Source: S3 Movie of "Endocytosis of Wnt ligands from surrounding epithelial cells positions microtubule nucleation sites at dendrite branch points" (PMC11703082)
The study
The authors use live imaging and genetics in Drosophila larvae to ask how neighbouring cells, Wnt signalling and endocytosis relate to microtubule nucleation in the dendrites of ddaE, a Class I dendritic arborization neuron in the body wall.

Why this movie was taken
Tagged clathrin can mark sites of endocytosis but also transport packets, so the authors filmed it over time in living dendrites. UAS-GFP-Clc (GFP-tagged clathrin light chain) is expressed in ddaE with the 221-Gal4 driver; no other treatment is given. Single panel, one channel, shown with inverted contrast: darker means more GFP-Clc. The field shows part of a ddaE dendrite including branch points. Black arrows in the first frames were added by the authors to point out some puncta. The printed clock runs from 00:00 to 01:00 in the usable frames; its units are not printed, probably minutes:seconds. Scale bar 3 µm.

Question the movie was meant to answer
How does GFP-Clc signal in and around dendrite branch points behave over time?

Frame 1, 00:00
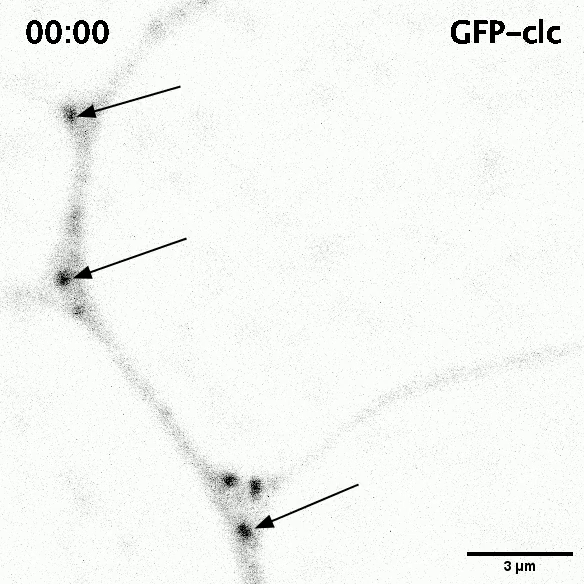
This is a stretch of ddaE's dendrite arbor, the fixed-pattern comb of a Class I sensory neuron lying under the larval epidermis. Clathrin light chain joins heavy chains in triskelia, which cycle between a soluble pool and lattices that bend plasma membrane into endocytic pits. Clathrin also coats endosomal and Golgi-derived membranes, and in other neurons it travels in transport packets. Other work in these neurons places Wnt signalling proteins and γ-tubulin, the microtubule nucleator, at dendrite branch points, partly on endosomes, so local uptake there could help supply nucleation sites. The movie tests persistence: a punctum that stays put suggests a lasting endocytic site, while one that runs along the shaft suggests cargo.

At the start, the dendrite already concentrates clathrin at its branch points. GFP-Clc forms one clear punctum at the uppermost junction, a strong and a weaker one at the middle junction, and three in and just below the widened lowest junction. The shafts between carry mostly faint, diffuse signal, probably soluble triskelia, with a few weak thickenings. The strongest puncta exceed this background clearly, so greater branch-point volume alone is unlikely to explain them. Each is near the resolution limit, so it may be one pit, a cluster, or a coated endosome; a single frame cannot tell.

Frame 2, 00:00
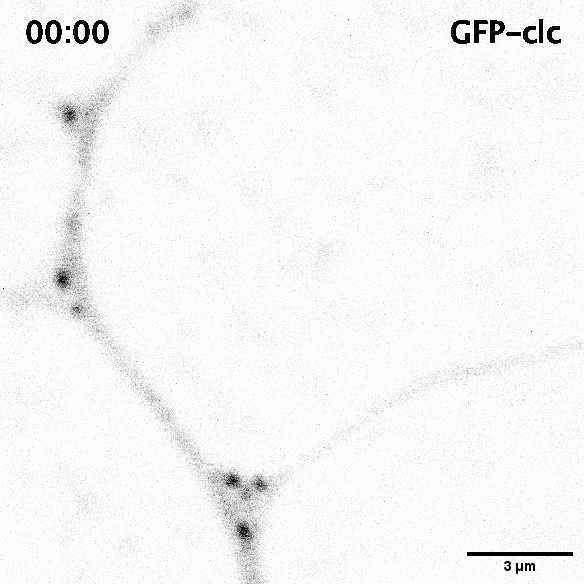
The neuron keeps its main clathrin structures in place at all three branch points, although the clock has not yet advanced, so this is only a brief test of persistence. The GFP-Clc puncta at the uppermost and middle junctions, and the one just below the lowest junction, hold position, as coated sites anchored to membrane or cytoskeleton would. None has run along a shaft as a transport packet might.

Within the lowest junction, the two neighbouring puncta shift by only about 0.1 µm while the one below stays still, so drift of the whole dendrite does not explain it. One of the pair also looks weaker, and a faint spot appears between them. This could be local jostling of coated endosomes, clathrin exchange or a new small assembly, but slight focus change or noise could produce the intensity differences. The weak shaft thickenings blur and shift, fitting a diffuse pool or small mobile carriers better than stable pits.

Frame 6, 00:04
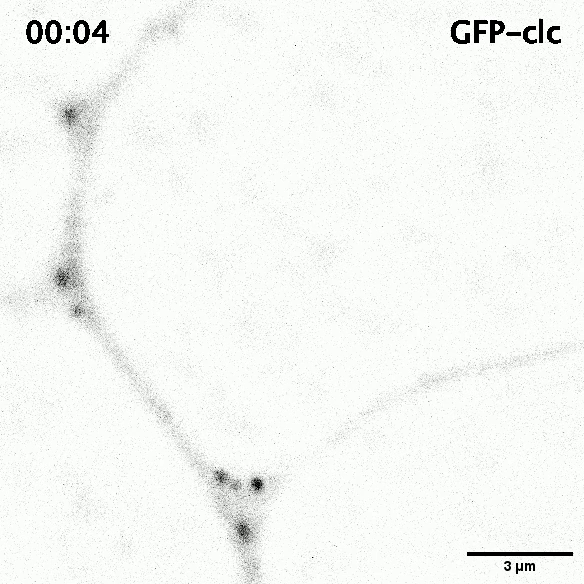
The lowest junction is the active one: its clathrin structures rearrange within the branch point while those elsewhere stay in place. The punctum nearest the shaft to the middle junction shifts about 0.3 µm toward that shaft, mostly in the first two clock units, then stops without entering it. If the units are seconds, this is slow and brief compared with typical motor-driven runs, and better fits a tethered endosome being tugged or a locally mobile coated structure.

Its partner on the other side grows stronger and more compact after a faint neighbour closes in on it and is no longer separate. That could be coalescence of coated endosomes or clathrin recruitment, but overlap below the resolution limit would look the same. Another faint spot lasts beside the shifted punctum, so these weak spots are probably real assemblies, not just noise as allowed earlier.

The upper and middle puncta and the one below the lowest junction hold position, but all three lose about a fifth to a quarter of their peak signal. Such a shared fade suggests slight defocus or bleaching more than clathrin loss.

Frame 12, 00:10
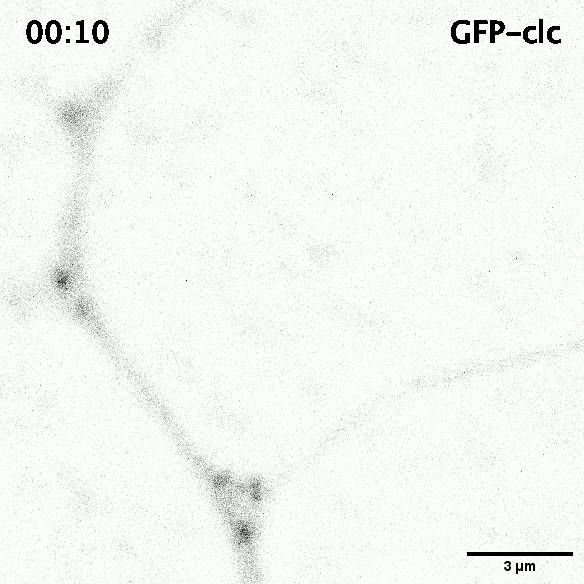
The branch points keep their clathrin, but individual assemblies in the lowest junction now diverge. The punctum that had become compact weakens over several clock units, to about a third of its contrast at 00:04, and by 00:10 it is a dimmer streak about 0.6 µm long, possibly two spots. This weakens the case for lasting coalescence: two coated structures may only have overlapped. A stretching endosome, movement during exposure or partial uncoating could look similar. Its partner closes up with the faint neighbour around 00:06–00:07, is distinct again at 00:08, then turns diffuse, which fits jostling of tethered structures better than directed transport.

The three anchored puncta fade in parallel without moving. Since the start, the main middle one and the one below the lowest junction have each lost about a third of their peak signal, and the upper one more than half, so that it is now a hazy pool. A shared, gradual fade at sites microns apart fits defocus or bleaching better than separate coat loss at each; the upper site may simply lie deeper out of focus, though some local loss there is not excluded. The middle junction's weaker punctum merely flickers in place. No punctum visibly travels along a shaft.

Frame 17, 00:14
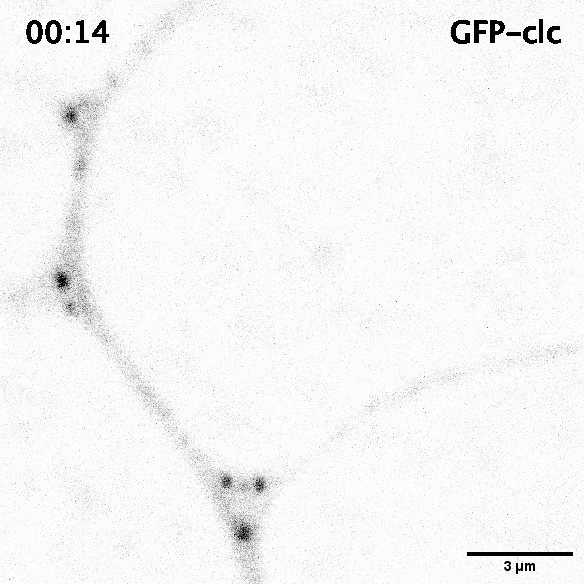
The neuron has kept clathrin at the same branch-point sites. Between 00:13 and 00:14 the puncta at the upper and middle junctions and the one below the lowest junction roughly double in peak signal within one frame, each in its former place and back to about its starting level. Simultaneous assembly at sites microns apart is unlikely, so a focus shift probably explains this. The full recovery also argues that the gradual fade before it was mostly defocus, not bleaching or coat loss.

Within the lowest junction, the streaked structure was already compact again by 00:11, before that refocusing. Its quick recovery favours jostling or two closely spaced coated structures over lasting uncoating. Its partner regains a distinct core by 00:13, and a faint clathrin spot still lies between them.

The middle junction's weak punctum appears about 0.3 µm aside at 00:14; it may have moved, or another structure entered focus. Small new spots lie about 1.5 µm from the upper punctum, one in the shaft beyond the upper junction and one in the shaft toward the middle junction. They could be carriers, but one frame shows no travel.

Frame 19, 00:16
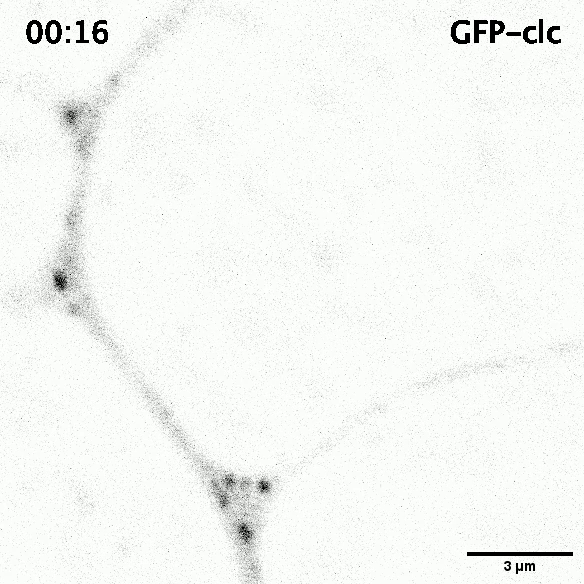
The dendrite adds clathrin structure inside its lowest branch point. A new GFP-Clc punctum appears at 00:15 along the junction's edge, about 0.6 µm from the punctum nearest the middle-junction shaft. It persists and is clearer at 00:16, with a fainter spot above it. The older punctum was still distinct when the new one appeared, so simple relocation is unlikely, but it then weakens, so partial splitting remains possible. Local coat assembly, or a coated endosome moving in from another depth, fits too. No approach along a shaft is visible, though a fast arrival between frames could be missed. All three anchored puncta dim by about a tenth from 00:14 to 00:16, which argues against a field-wide gain in focus.

The far partner shifts only about 0.1 µm, while the main middle punctum and the one below the lowest junction hold their sites. The middle junction's weak punctum stays near its 00:14 position but dims.

Of the two possible carriers near the upper junction, the one in the shaft beyond it stays put, so it is probably not in transit. The other, in the shaft toward the middle junction, dims at 00:15; at 00:16 a blurred spot lies about 0.5 µm nearer the upper junction, so it may be creeping in.

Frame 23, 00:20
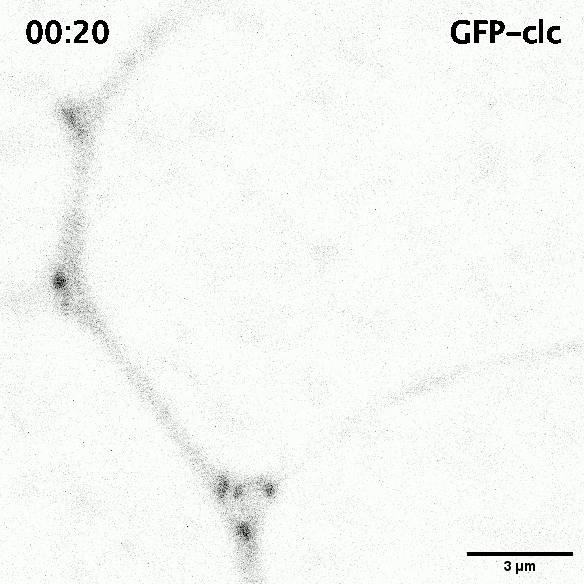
The neuron keeps its clathrin assemblies within the lowest branch point but rearranges them. The punctum that appeared at 00:15 moves about 0.4 µm along the junction's edge toward the middle-junction shaft, mostly between 00:17 and 00:18. There it becomes indistinguishable from the fainter spot above it, and this elongated structure lasts through 00:20, so coalescence or simple overlap could both explain it. The older punctum shifts a similar distance deeper into the junction. The far partner holds until 00:19, then steps about 0.2 µm toward the thin side branch. Their different directions and timing, with the punctum below still fixed, rule out whole-dendrite drift and probably reflect tethered or locally mobile coated endosomes more than fixed pits.

The middle junction's weak punctum reappears beside the strong one at 00:18–00:19, then dims. It may have shuttled, or two sites may alternate in visibility.

The upper junction probably receives the possible carrier seen in its lower shaft at 00:14. By 00:20 a distinct spot lies only about 0.5 µm from the upper punctum, about 1 µm nearer than that carrier was, though it was faint in between and the link is not certain. Such a slow advance suits a loosely tethered structure better than a free motor-driven run. The anchored puncta dim together again, probably from defocus.

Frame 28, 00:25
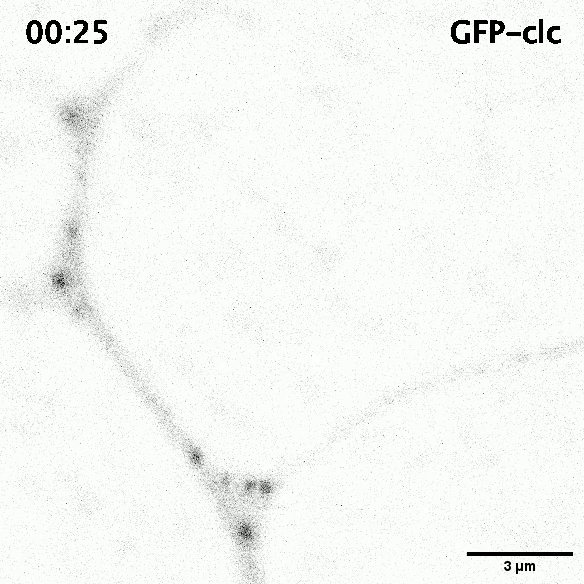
The dendrite now sends a clathrin structure out of its lowest branch point into a shaft, the first clear exit in this movie. The elongated structure at the junction's edge becomes compact by 00:21 and barely moves until 00:23. Its strong part then advances about 0.35 µm to the shaft's mouth by 00:24 and about 0.7 µm along the shaft by 00:25. If the units are seconds, that acceleration suits a coated endosome or carrier released from a tether and pulled by a motor; which motor cannot be told without the soma's direction. A weaker spot stays behind, so the 00:17–00:20 merger was overlap or temporary association, or the structure has split. A fixed plasma-membrane pit no longer explains this punctum.

Deeper in the junction, the older punctum's site empties by 00:21 as a spot strengthens beside the far partner. It may have crossed about 0.5 µm, or joined its neighbour while another assembly became visible. The main middle punctum and the one below the lowest junction remain anchored. A faint spot in the upper shaft may be nearing the middle junction.

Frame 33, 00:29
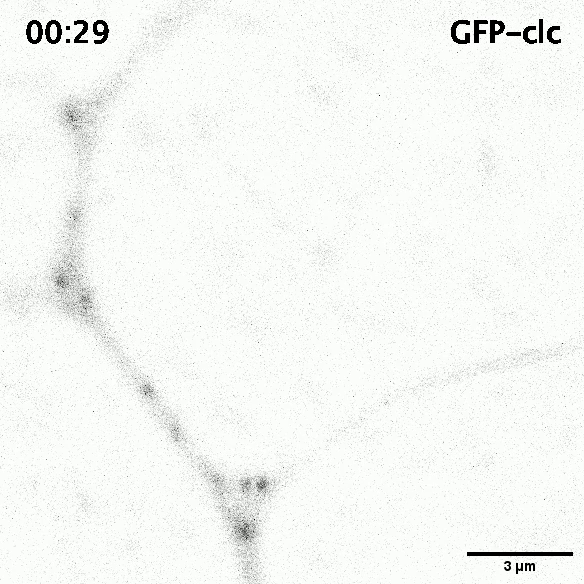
The dendrite now carries clathrin structures between branch points, with traffic reaching the middle junction. The punctum that left the lowest junction runs about 2.2 µm along the shaft by 00:27, then almost stalls about halfway across. If the units are seconds, that is roughly 0.8 µm per second, a speed typical of motor-driven cargo; the stall could be a tether or motor detachment. The carrier probably splits on the way, because from 00:26 a weak spot lies about 0.6 µm behind it, where none was distinct before, and stays there.

A second weak spot leaves the lowest junction around 00:26–00:27. By 00:29 it is no longer distinct from that left-behind spot, so it has probably caught up with it.

The faint upper-shaft spot I suspected does enter the middle junction, passing the strong punctum by 00:27 and probably joining or overlapping a spot at the far edge. Another faint one starts down behind it. Carriers thus approach this junction from both sides, moving in opposite directions along the arbor. Mature Drosophila dendrites have almost all minus-end-out microtubules (PMC7067398), so opposing motors are a likelier cause than mixed tracks. The main middle punctum and the one below the lowest junction stay anchored, so resident and mobile clathrin pools coexist.

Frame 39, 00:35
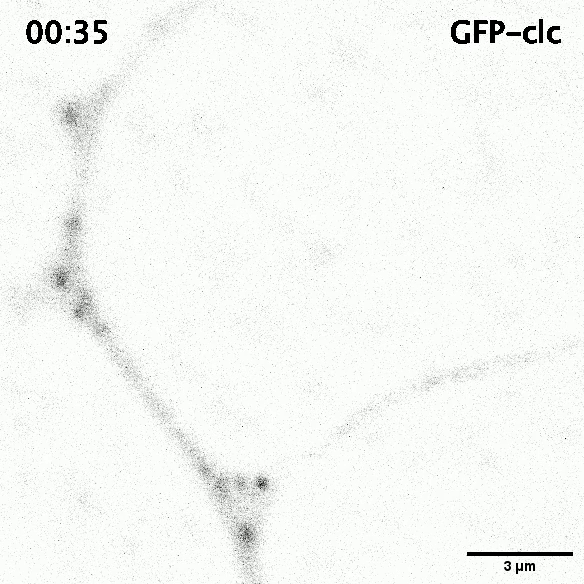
The neuron restarts its stalled clathrin carrier, so the pause midway along the shaft was temporary. The punctum barely moves until 00:32, then covers about 0.5, 0.9 and 0.6 µm in successive frames and reaches the mouth of the middle junction by 00:35. If the units are seconds, that pause and run suit motor-driven cargo that was briefly tethered or had lost its motor grip.

The weaker spot behind it does not follow. It stays put until about 00:32, then probably backs up roughly 1.2 µm to the lowest junction, though its dimness at 00:34 makes that link uncertain. This adds to the evidence for bidirectional traffic here.

The middle junction's shaft-side clathrin elongates by 00:32, compacts at 00:34 and looks double at 00:35, all before the carrier merges with it, so local jostling is likely. The follower in the upper shaft has stopped, shifting only about 0.1 µm. It sits where a faint spot has marked this shaft since the first frames, so it may be held at an anchored structure. In the lowest junction, one spot shuttles about 0.3 µm beside its fixed partner, while the main middle punctum and the one below the lowest junction stay anchored.

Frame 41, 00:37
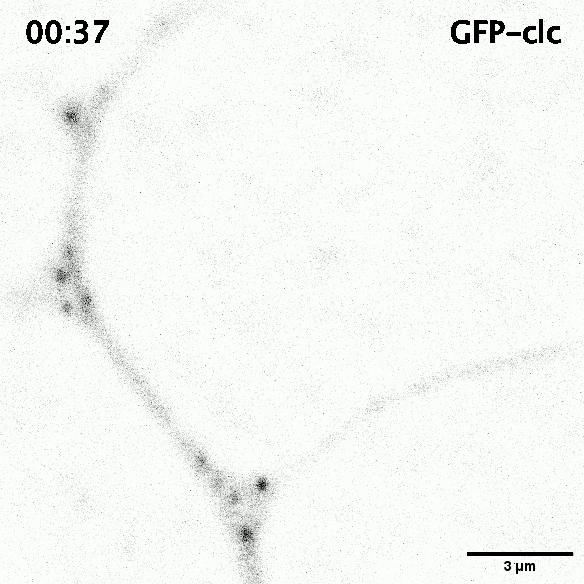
The neuron delivers its clathrin carrier into the middle branch point, and traffic now converges there from both shafts. By 00:36 the carrier is no longer separate from the two shaft-side spots. By 00:37 one spot remains there and another lies about 0.6 µm across the junction, beside the thin side branch. A coated structure probably crossed over, but the frames cannot tell whether it was the carrier or a resident, nor whether membranes fused.

The upper-shaft follower barely moves until 00:36, then advances about 0.7 µm to within 1 µm of the main punctum, consistent with another pause released into motor-driven movement.

In the lowest junction, the shaft-side spot strengthens at 00:36, partly because the anchored puncta sharpen too, so focus improved. At 00:37 a punctum sits about 0.8 µm away at the shaft's mouth, probably a new departure, with fainter signal left behind. It may be the same structure that had just backed into the junction, now turned round. The shuttling spot moves about 0.5 µm deeper, while its partner, the punctum below and the main middle punctum stay anchored.

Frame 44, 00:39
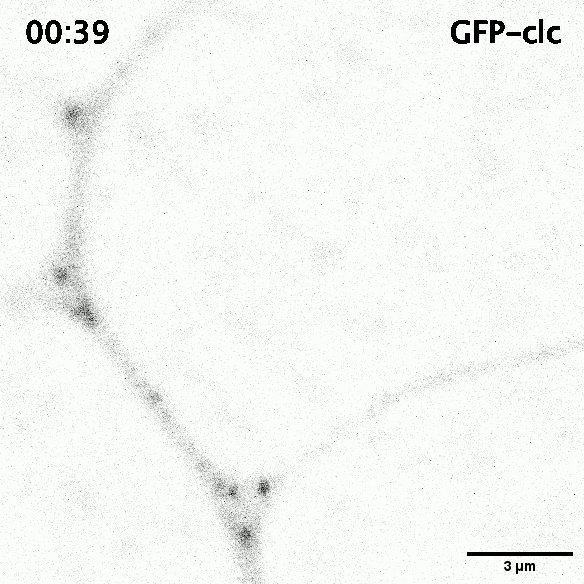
The neuron sends a second clathrin carrier from the lowest junction toward the middle one, confirming the departure suspected at 00:37. The punctum at the shaft's mouth dims but stays distinct as it travels about 2.2 µm by the later 00:39 frame, slowing at the end. If the units are seconds, it averages roughly 0.8 µm per second, again suiting motor-driven cargo on the first carrier's route. The faint signal left behind persists, so only part of the clathrin there departed.

The upper-shaft follower reaches the middle junction by 00:38, appearing beside the main punctum, and then is no longer separate. By early 00:39 the shaft-side clathrin looks stronger; the side-branch spot then disappears as that signal elongates. The follower and the side-branch spot have probably gathered there, but overlap could look like fusion, and a depth change could hide a spot.

The main middle punctum and those at the lowest junction stay near their sites while cargo passes, again separating resident from mobile clathrin.

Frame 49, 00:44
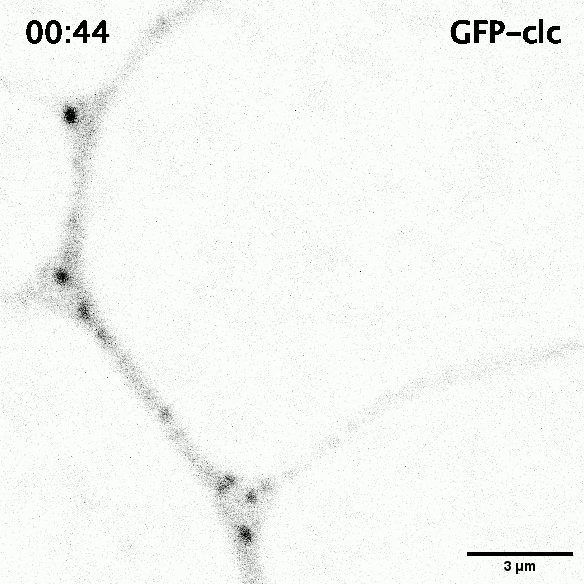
The neuron's second clathrin carrier does not reach the middle junction. It turns back about 0.6 µm toward the lowest one by 00:41, then stalls. It stops on a faint clathrin spot that has marked this point of the shaft since the first frames, so an anchored structure may hold it there. Because almost all microtubules in mature Drosophila dendrites point minus-end-out (PMC7067398), the reversal fits competing motors better than a switch between oppositely oriented tracks.

At the middle junction, the elongated shaft-side clathrin compacts at 00:40. By 00:41 it resolves into a resident spot and another about 0.9 µm away in the shaft, which then stays nearly in place. So at least part of the gathering at 00:39 was temporary, although this spot could be either former cargo or a resident that split.

In the lowest junction, the far partner I had called fixed moves about 0.5 µm deeper after 00:41, leaving a faint spot behind; it is probably a tethered endosome or a splitting structure rather than a stable pit. Beside it, the shaft-side clathrin dims, then shows as a close pair by 00:44.

The upper, main middle and lowest puncta sharpen together at 00:44, again probably refocusing rather than recruitment. Their positions persist, marking the more stable clathrin sites.

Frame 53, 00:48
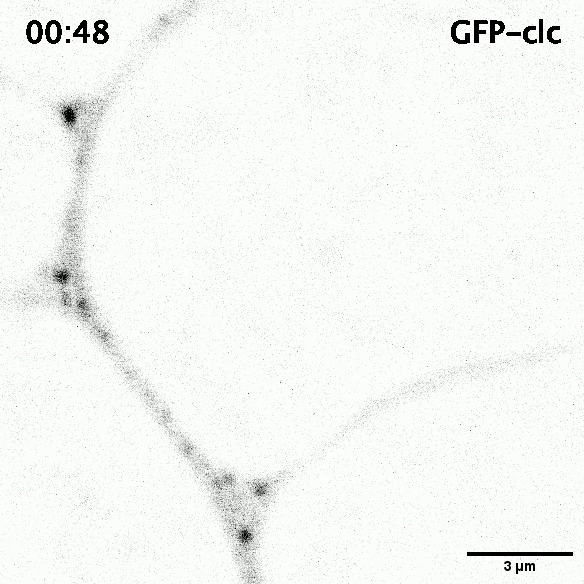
The neuron probably launches a third clathrin carrier from the lowest junction while the second stays stalled. A faint spot appears at the shaft's mouth at 00:46; at 00:47 a clear punctum lies about 0.9 µm farther along the shaft, and by 00:48 it has advanced only another 0.1–0.2 µm. If the units are seconds, this again suits motor-driven movement between brief tethering events. The stall site of the second carrier never empties, although it dims from 00:46 to 00:47, so the new punctum might instead be part of that carrier jumping back about 1.3 µm. A fresh departure is the simpler reading, because the mouth was already occupied while the stall site was still full.

At the middle junction, the shaft-side clathrin compacts by 00:46, then resolves into two spots about 0.4 µm apart, the weaker nearer the side branch. Splitting or separation of overlapping endosomes fits; the nearby shaft spot stays almost still.

In the lowest junction, the far partner returns about 0.35 µm toward the thin side branch by 00:46, where the faint spot is no longer separate. This supports a tethered, mobile endosome. The shaft-side pair fluctuates and dims, while the upper, main middle and lowest puncta remain anchored.

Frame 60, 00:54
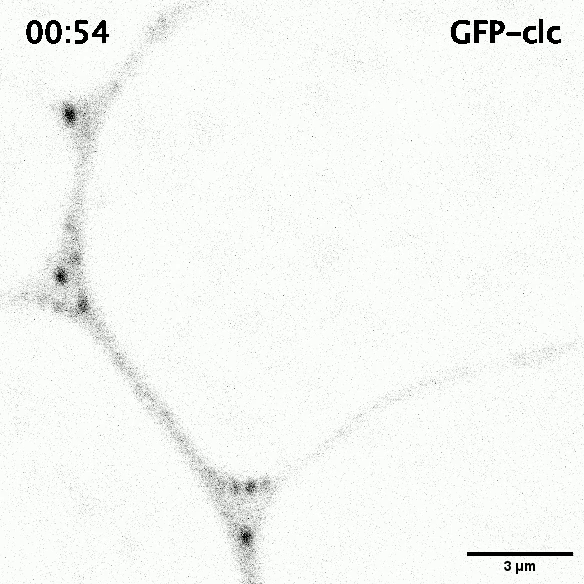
The neuron drives the latest clathrin carrier from the lowest junction to the middle one. From its pause near the lowest junction, the carrier moves on about 0.4 µm by 00:49, reaches the second carrier's stall site at 00:50, then advances about 1.7 µm by 00:52. If the units are seconds, it averages roughly 0.8 µm per second. The weak signal at that site remains after it passes, as it was there before any carrier came, so a separate, probably tethered structure sits there and need not stop every cargo.

By early 00:53 the carrier lies against the still spot near the middle junction. Moments later the two have parted: one punctum is about 0.5 µm back along the shaft, while new signal lies inside the middle junction, past its shaft-side resident. By 00:54 the still spot's site is no longer distinct, the backed-up punctum has faded, and a new punctum lies at the mouth of the upper shaft. One structure has probably crossed the junction while the other rebounded, but which was the carrier cannot be told.

In the lowest junction, the far partner moves about 0.3 µm inward, and a weak spot appears near the side branch at 00:54. The upper, main middle and lowest puncta stay anchored.

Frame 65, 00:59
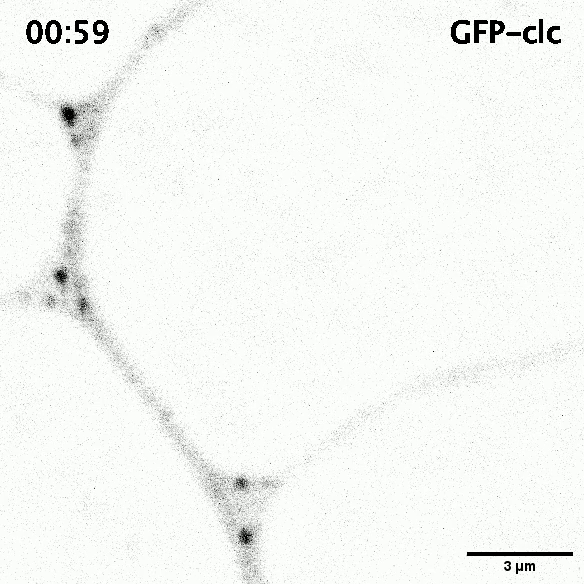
The neuron sends a clathrin carrier from the middle junction to the upper one, so traffic now links this pair of branch points in the upward direction too. The spot at the mouth of the upper shaft at 00:54 runs about 3.3 µm by 00:57, then stops roughly 0.7 µm short of the upper punctum and stays there through 00:59. If the units are seconds, that is about 1.2 µm per second followed by tethering. Its pace and direction continue those of the signal seen inside the middle junction at 00:53, so one structure probably crossed that branch point without pausing. It passes a faint spot that has marked this shaft since the first frames and stays behind, probably tethered.

Below the middle junction, the punctum that rebounded at 00:53 is faintly visible where it stopped until about 00:57, so it had not left. The middle junction's weaker spot shifts about 0.2 µm toward the thin side branch.

In the lowest junction, the weak shaft-side spot dips inward by 00:56 and is no longer separate by 00:59, while its partner shifts about 0.3 µm toward where it had been; overlap or joining fits.

The upper and main middle puncta darken in place as a thin branch becomes visible, suggesting refocusing; with the lowest punctum, they remain anchored.

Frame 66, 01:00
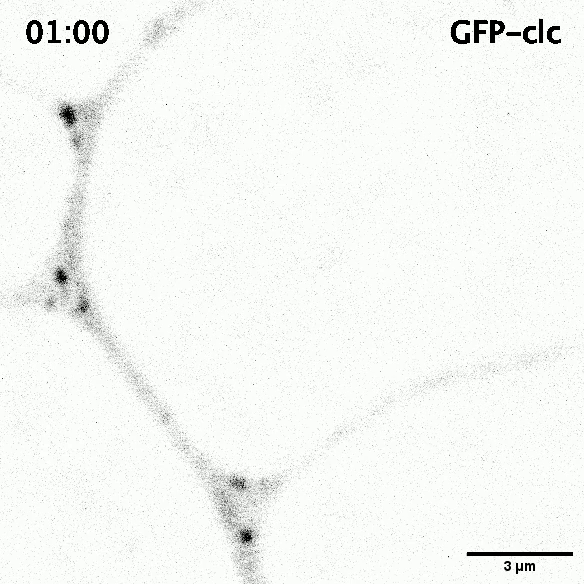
The neuron ends the sequence with its clathrin still concentrated at the same branch points and starts no new run. The upper, main middle and lowest GFP-Clc puncta hold position, and the middle junction keeps its shaft-side spot and the weaker one by the side branch. The carrier's faint signal remains about 0.7 µm short of the upper punctum, so it still looks stalled, probably tethered, rather than delivered. In the lowest junction, the mobile structure broadens and its centre shifts only about 0.1 µm, too little to call a split.

Over the whole clock, the dendrite thus holds two clathrin populations: strong puncta at branch points and fainter spots in the shafts persist, while others jostle within junctions or run between them with pauses and some reversals. The persistent ones fit lasting endocytic sites, but anchored coated endosomes would look the same; showing uptake, or any link to Wnt signalling and nucleation, needs other markers.

